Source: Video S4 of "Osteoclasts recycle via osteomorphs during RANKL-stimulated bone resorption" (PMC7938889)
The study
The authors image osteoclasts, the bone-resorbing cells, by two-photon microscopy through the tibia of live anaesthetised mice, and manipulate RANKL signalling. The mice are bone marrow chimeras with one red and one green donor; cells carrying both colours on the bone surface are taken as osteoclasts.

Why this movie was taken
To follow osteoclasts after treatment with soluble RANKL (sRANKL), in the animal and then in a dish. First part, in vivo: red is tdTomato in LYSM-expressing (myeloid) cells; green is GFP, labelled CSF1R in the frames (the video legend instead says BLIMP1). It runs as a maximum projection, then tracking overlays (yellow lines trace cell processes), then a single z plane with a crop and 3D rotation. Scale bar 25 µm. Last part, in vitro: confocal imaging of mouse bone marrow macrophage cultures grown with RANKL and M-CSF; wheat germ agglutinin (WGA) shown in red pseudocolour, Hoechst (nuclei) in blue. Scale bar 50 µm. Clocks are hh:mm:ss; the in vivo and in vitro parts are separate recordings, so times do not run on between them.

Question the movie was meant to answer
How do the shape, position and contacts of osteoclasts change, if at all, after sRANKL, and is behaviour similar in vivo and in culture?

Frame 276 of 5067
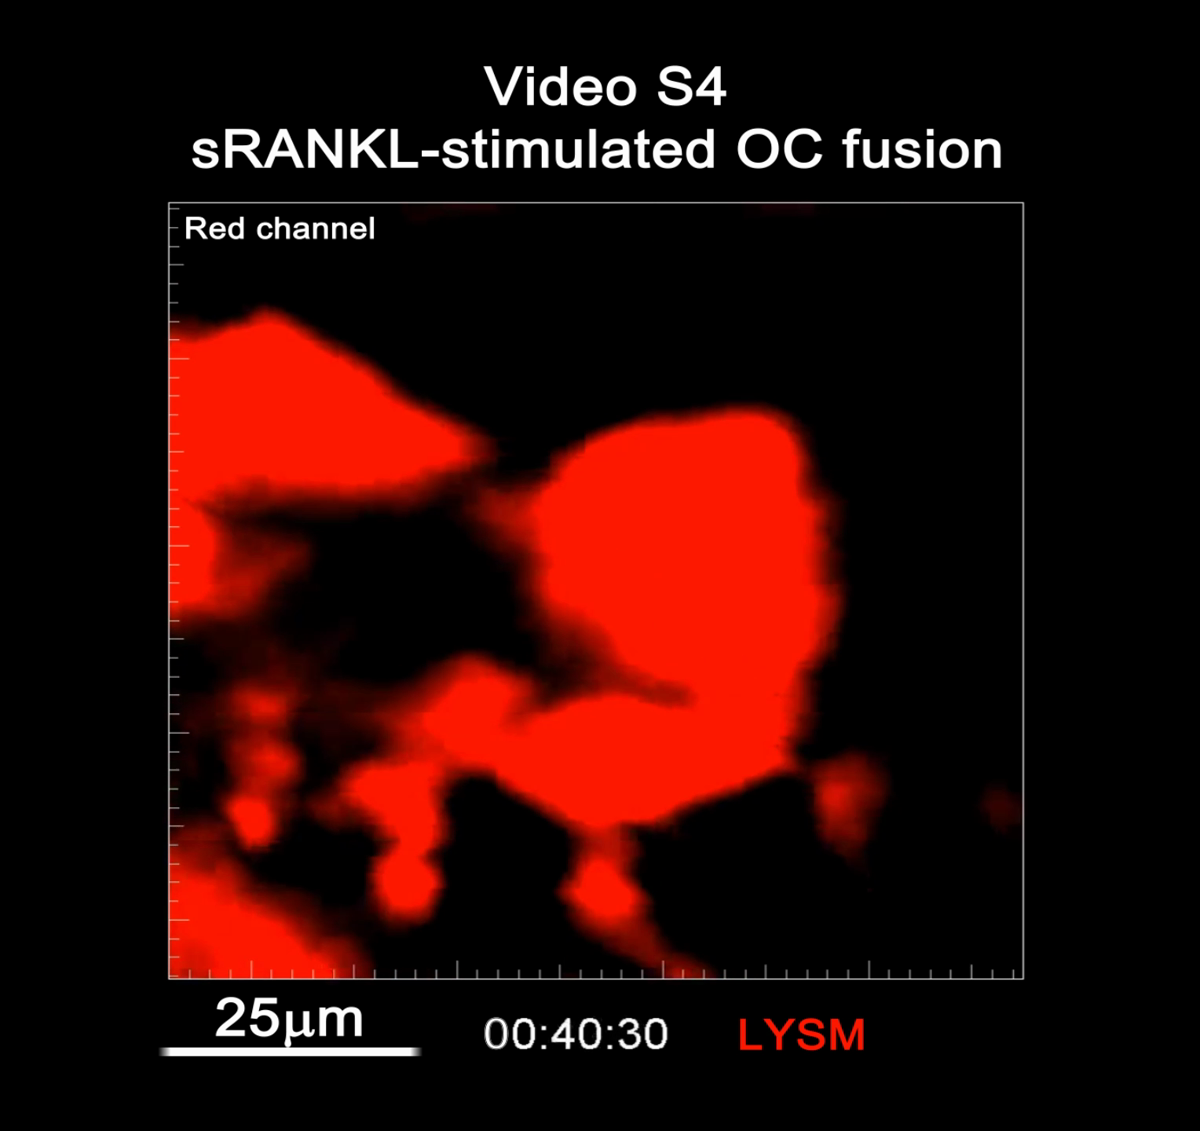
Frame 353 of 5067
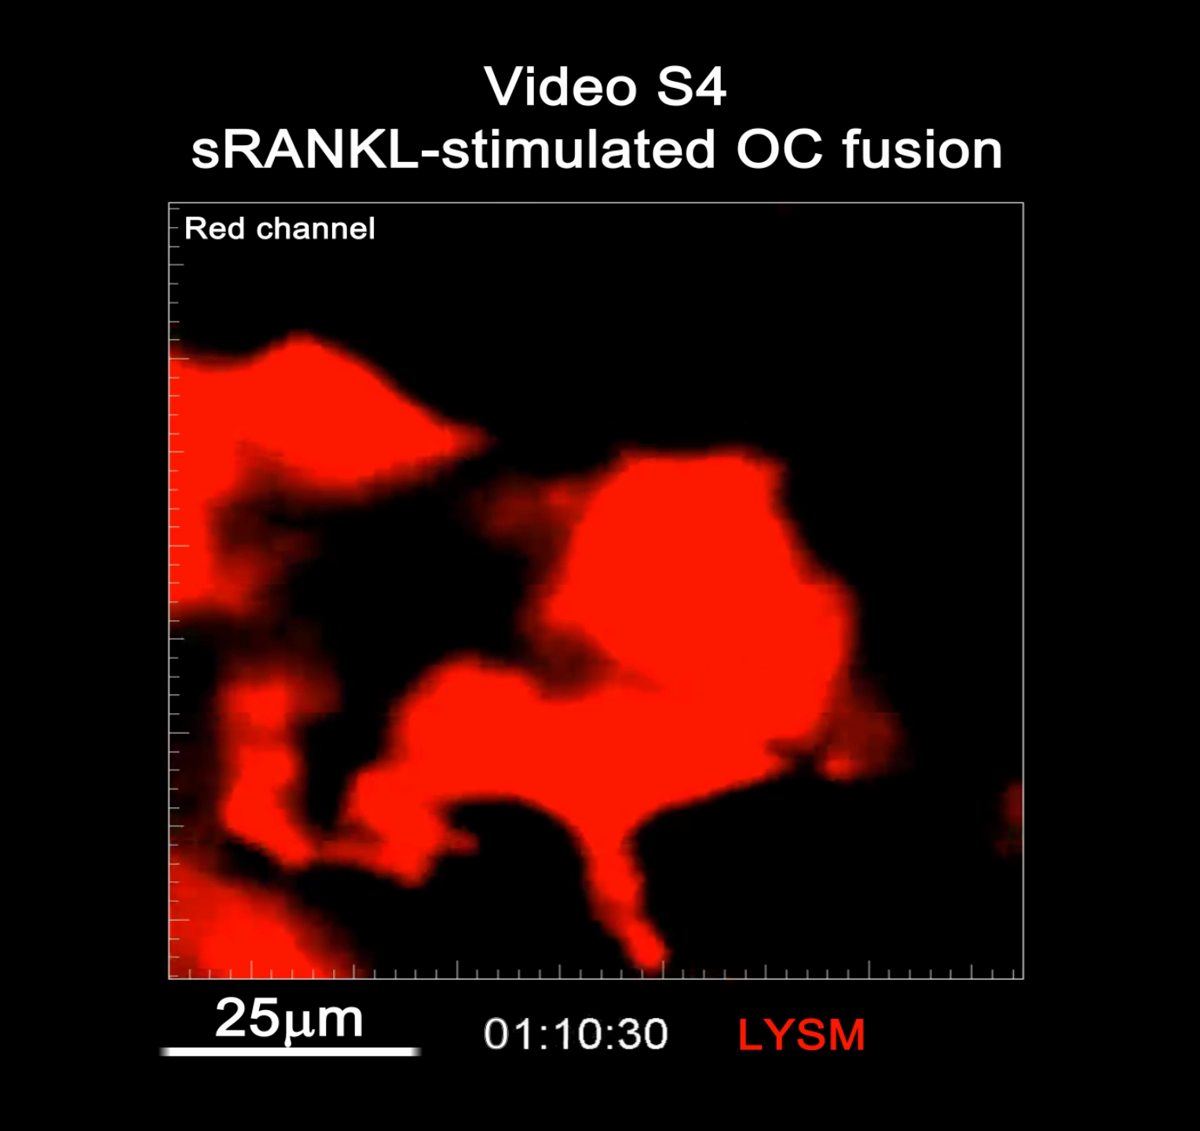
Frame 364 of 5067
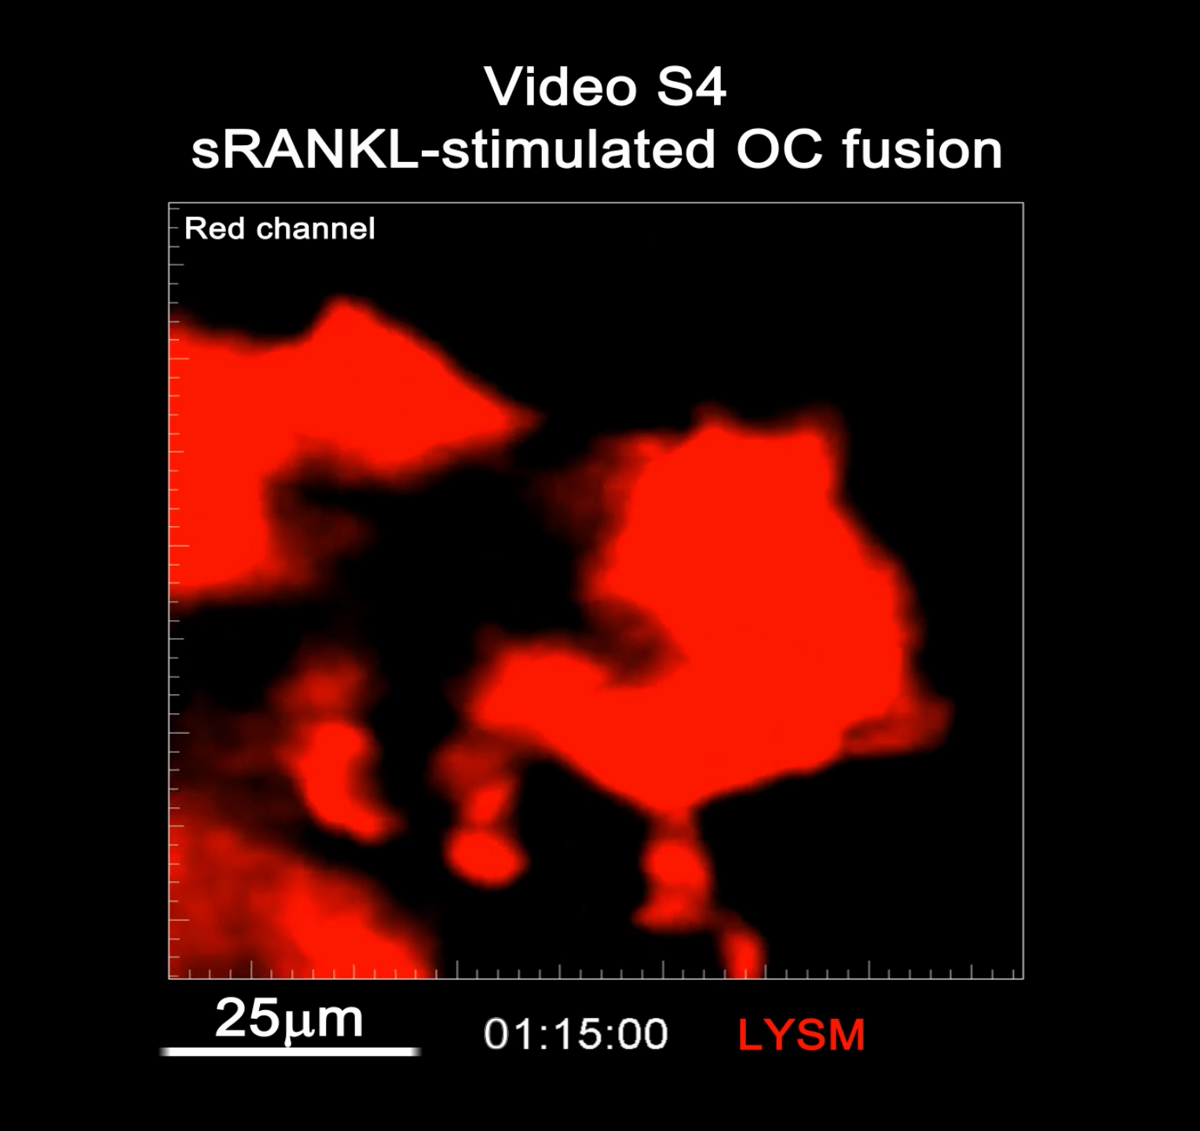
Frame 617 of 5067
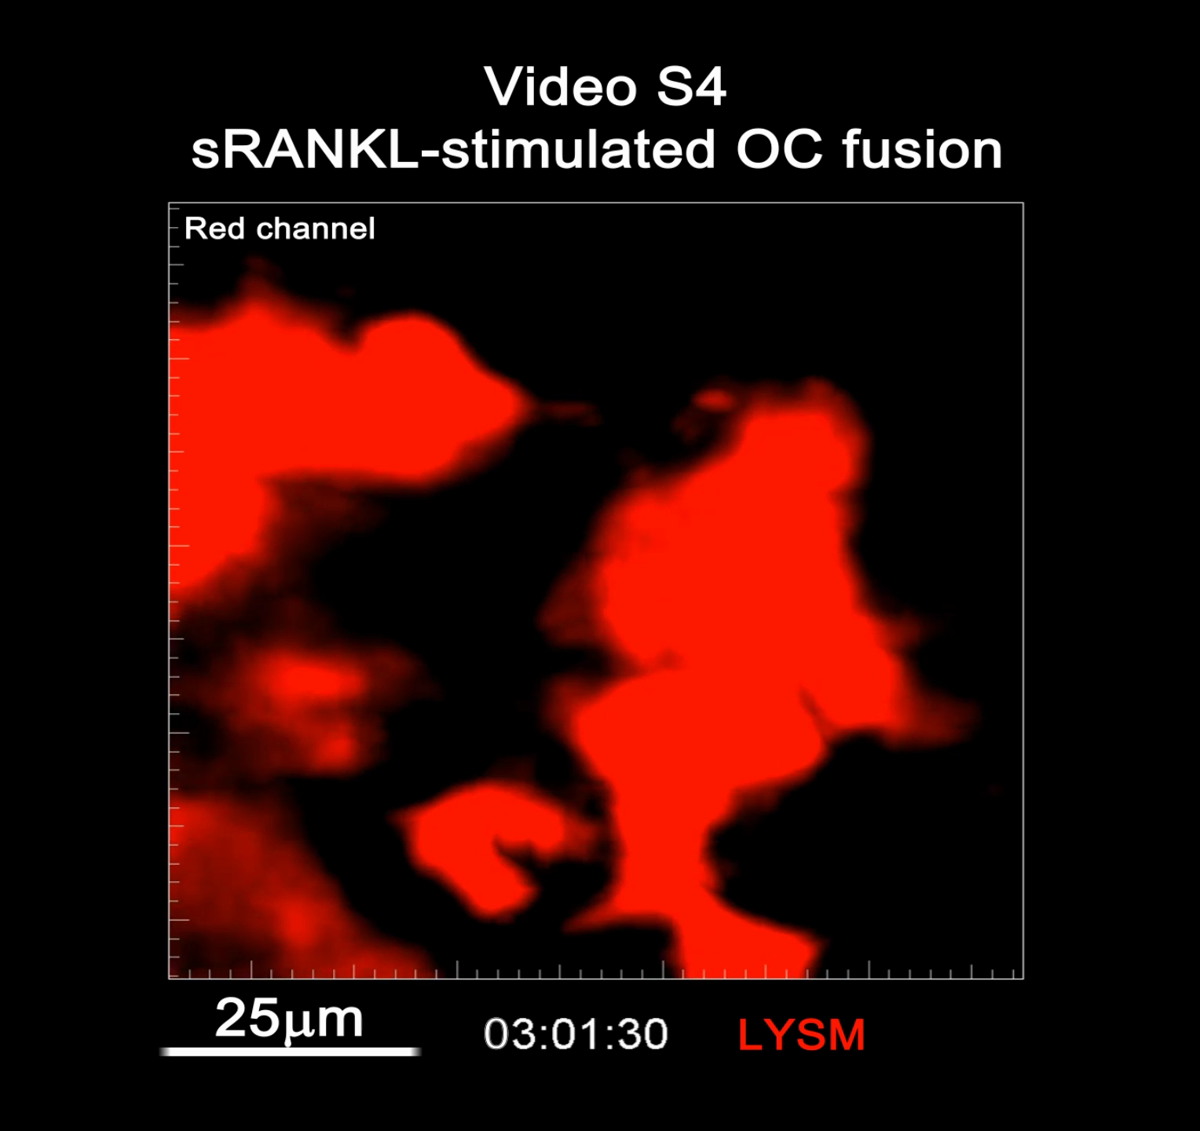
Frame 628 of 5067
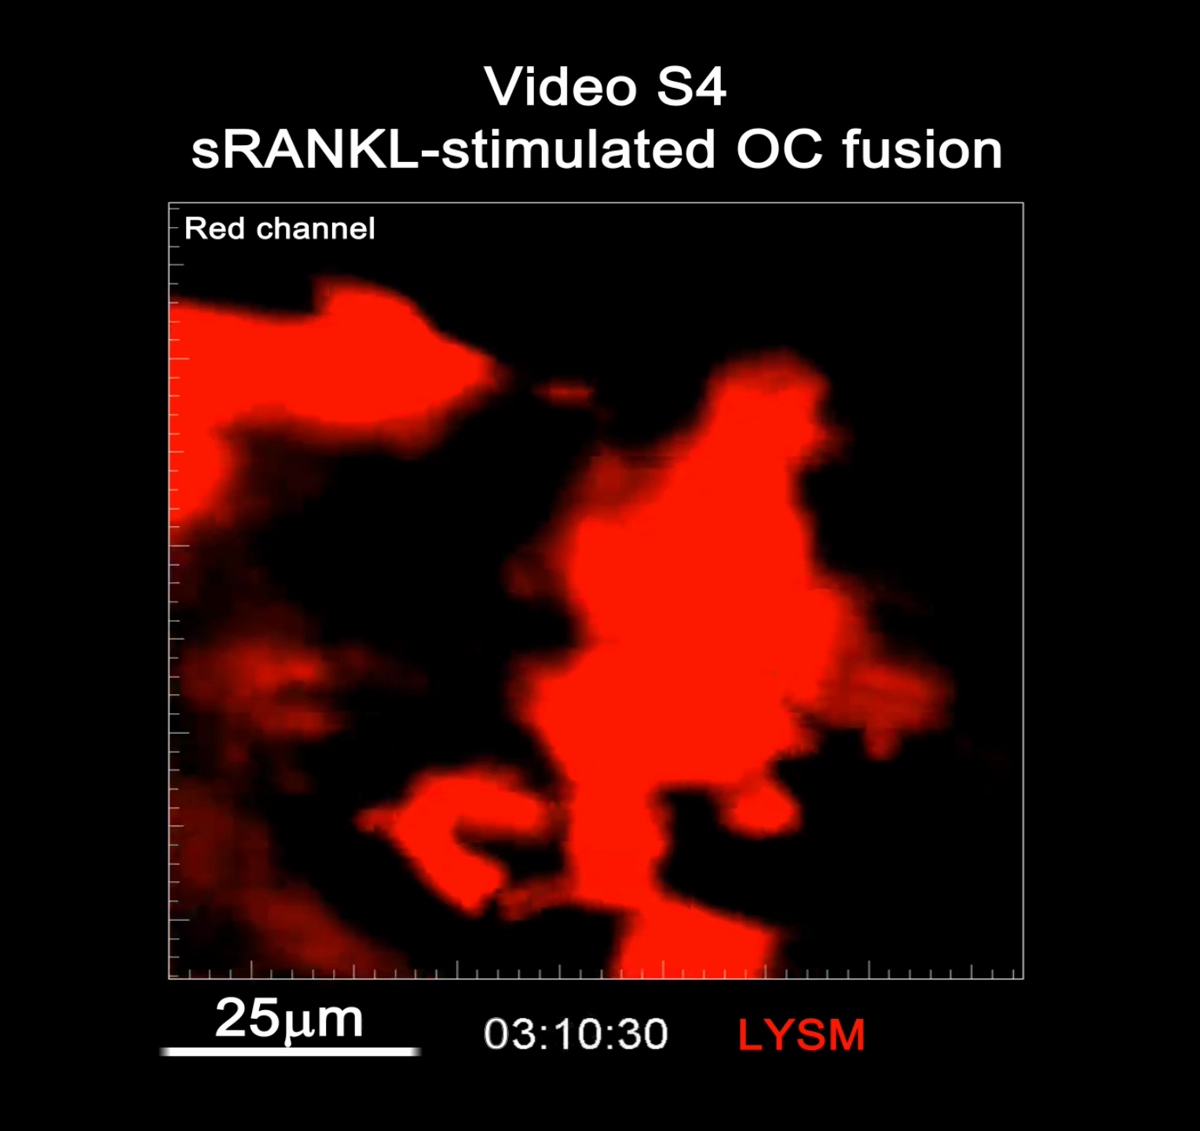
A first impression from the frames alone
The in vivo junction opens at least twice before it lasts, and slits recur at its outer edge. Seen: tdTomato bridges the cells near 40 min. A cleft crosses the interface at 46-48 min, it rejoins by about 55 min, parts again at 91-96 min (thin seam at frame 393) and rejoins by 1:42. Short slits remain or return near the lower cell's pointed end at 1:57 (frame 1525), 2:19:30 (1666) and 3:00 (1794). Two of these times follow the authors' 'Fusion' mask at 2:06. Established: brief contacts precede fusion in culture. Inference: adhesion may be reversible until a late commitment step, narrow pores may reseal, or the upper cell's corner may lie over the lower cell so that only part of the interface is joined. Full partings in living bone, before the call and on a scale of tens of minutes, are not explained by a simple one-step fusion.

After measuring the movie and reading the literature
Seam between two touching osteoclasts fades in and out
At one contact between two bone-resorbing cells in a living mouse, a thin dim line twice appeared across the join and faded again, but it never became a black gap, and the film cannot show whether the cells had truly merged or were only pressed together.

Two osteoclasts in a mouse tibia close on each other after sRANKL. Does their junction really open and re-form before the authors call fusion at 2:06? The deciding tests, a plane-by-plane gap in raw stacks and dye exchange between the cells, cannot be run: the single plane appears only at the end and both cells are red.

At this one junction a seam does come and go. I measured the brightest red path linking the cells. It is absent while they are apart, reaches the display ceiling by about 40 min, falls to 170-196 of 255 at 46-53 min, recovers, falls to 198-218 at 91-97 min, and stays at ceiling from about 100 min. Short slits persist at the outer edge. So 2 of 2 openings are on screen, but 0 of 2 are full partings: the seam never nears black and is about 1.3-3.5 um wide, in a clipped projection from 0.83 um pixels and 2-3 um steps.

Imaging contributes, but not everything. The film is spliced blocks; the first bridging sits at one jump and the fusion call beside another. In the second opening the two deepest samples are the dimmest fields, and the seam vanishes at 93 min as the field recovers. The other 3 of 5 open samples are no dimmer than joined ones. The first opening has no field dimming and the outlines reshape, though a lower-left patch dims with it. I infer that the upper cell's edge probably did draw back then.

Video S3 shows similar flicker at 1 measured junction already masked as fused. Some dips go with dimmer fields, others do not, and later dimming opens nothing.

At 3:52:30 green lies only in the lower cell (144 against 0.1 in the projection, 102 against 0.1 in the single plane). Shared cytoplasm should even this out, so it speaks against resealing pores. It is weak evidence, since the upper cell was nearly without green at the start and green is thresholded.

The paper describes no reopening in the passages read. It says the cells "appeared" to fuse and admits saturation; Fig. 2E skips these times and 2F keeps two surfaces until about 2:07. Temporary contact before fusion therefore does not contradict it. In culture, metastable contacts and reversible early steps are already described.

Verdict: a genuine but shallow seam in one cell pair, from touching cells that shift in a saturated projection. Its cause is only partly resolved, and reversible contact is already known.

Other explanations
1. Reversible adhesion with a late commitment step at about 2:06. For: opening 1 is probably real local edge retraction (about 0.6), and 3 of 5 open samples of opening 2 are not explained by dimming. Against: red has been at ceiling since about 100 min with nothing new at 2:06, a splice sits at about 2:07, n=1. About 0.13 as the whole account; commitment is untested.
2. Fusion pores opening and resealing. For: nothing direct. Against: one-sided green at the end; tdTomato in both partners cannot show exchange. About 0.04.
3. Pure depth, brightness or display artefact with no relative motion. For: splices, the deepest samples of opening 2, two S3 dips. Against: opening 1, 3 of 5 samples of opening 2, S3 junction at ceiling in dimmer fields. About 0.08 for both openings; about 0.45 for opening 2 alone.
Separate question, not a rival for the seam: whether the cells fused at all. The film does not decide it; the one-sided green weakens full mixing by the end, and the upper cell's low starting green limits that.

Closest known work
Nearest: PMC7554939 (opened), review of live osteoclast fusion in culture: cells collide and detach, multinucleated cells form "metastable connections", tube-linked partners often break off, and all steps before pore expansion are suggested to be reversible. Same idea; what is left is only that one broad contact in living bone may do so.
PMC3349023 (opened): short contacts before fusion in culture, cites 1984 work with cells moving to and from each other; separated bodies can fuse again.
PMC6221100 (opened): 45% of fusions by broad contact, about 5% from on top; no reversal in passages read.
PMC5550915 (opened): connected osteoclasts separate when Arp2/3 is blocked; drug-induced, culture.
PMC7938889 (source, opened): in vivo fusion call, no reopening found.
Other intravital osteoclast papers in a check were not opened.

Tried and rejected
Seam as a full gap: rejected, floor 170 of 255. Dimming as the sole cause of opening 2: rejected, 3 of 5 open samples lie in the joined range of field area. Dimming as the sole cause in S3: rejected. Third playback (crop): not used, its sides are cut. First clock read missed the clock, repeated in a check. Green measurement in the cropped 3D frame failed; the projection and single-plane values before it stand. Phase correlation returned zero shift within every block, perhaps because it locks on the fixed frame edge or large static cells, so slow drift within blocks is not excluded. Only every ninth frame is decoded, eased by two playbacks with different sampling.

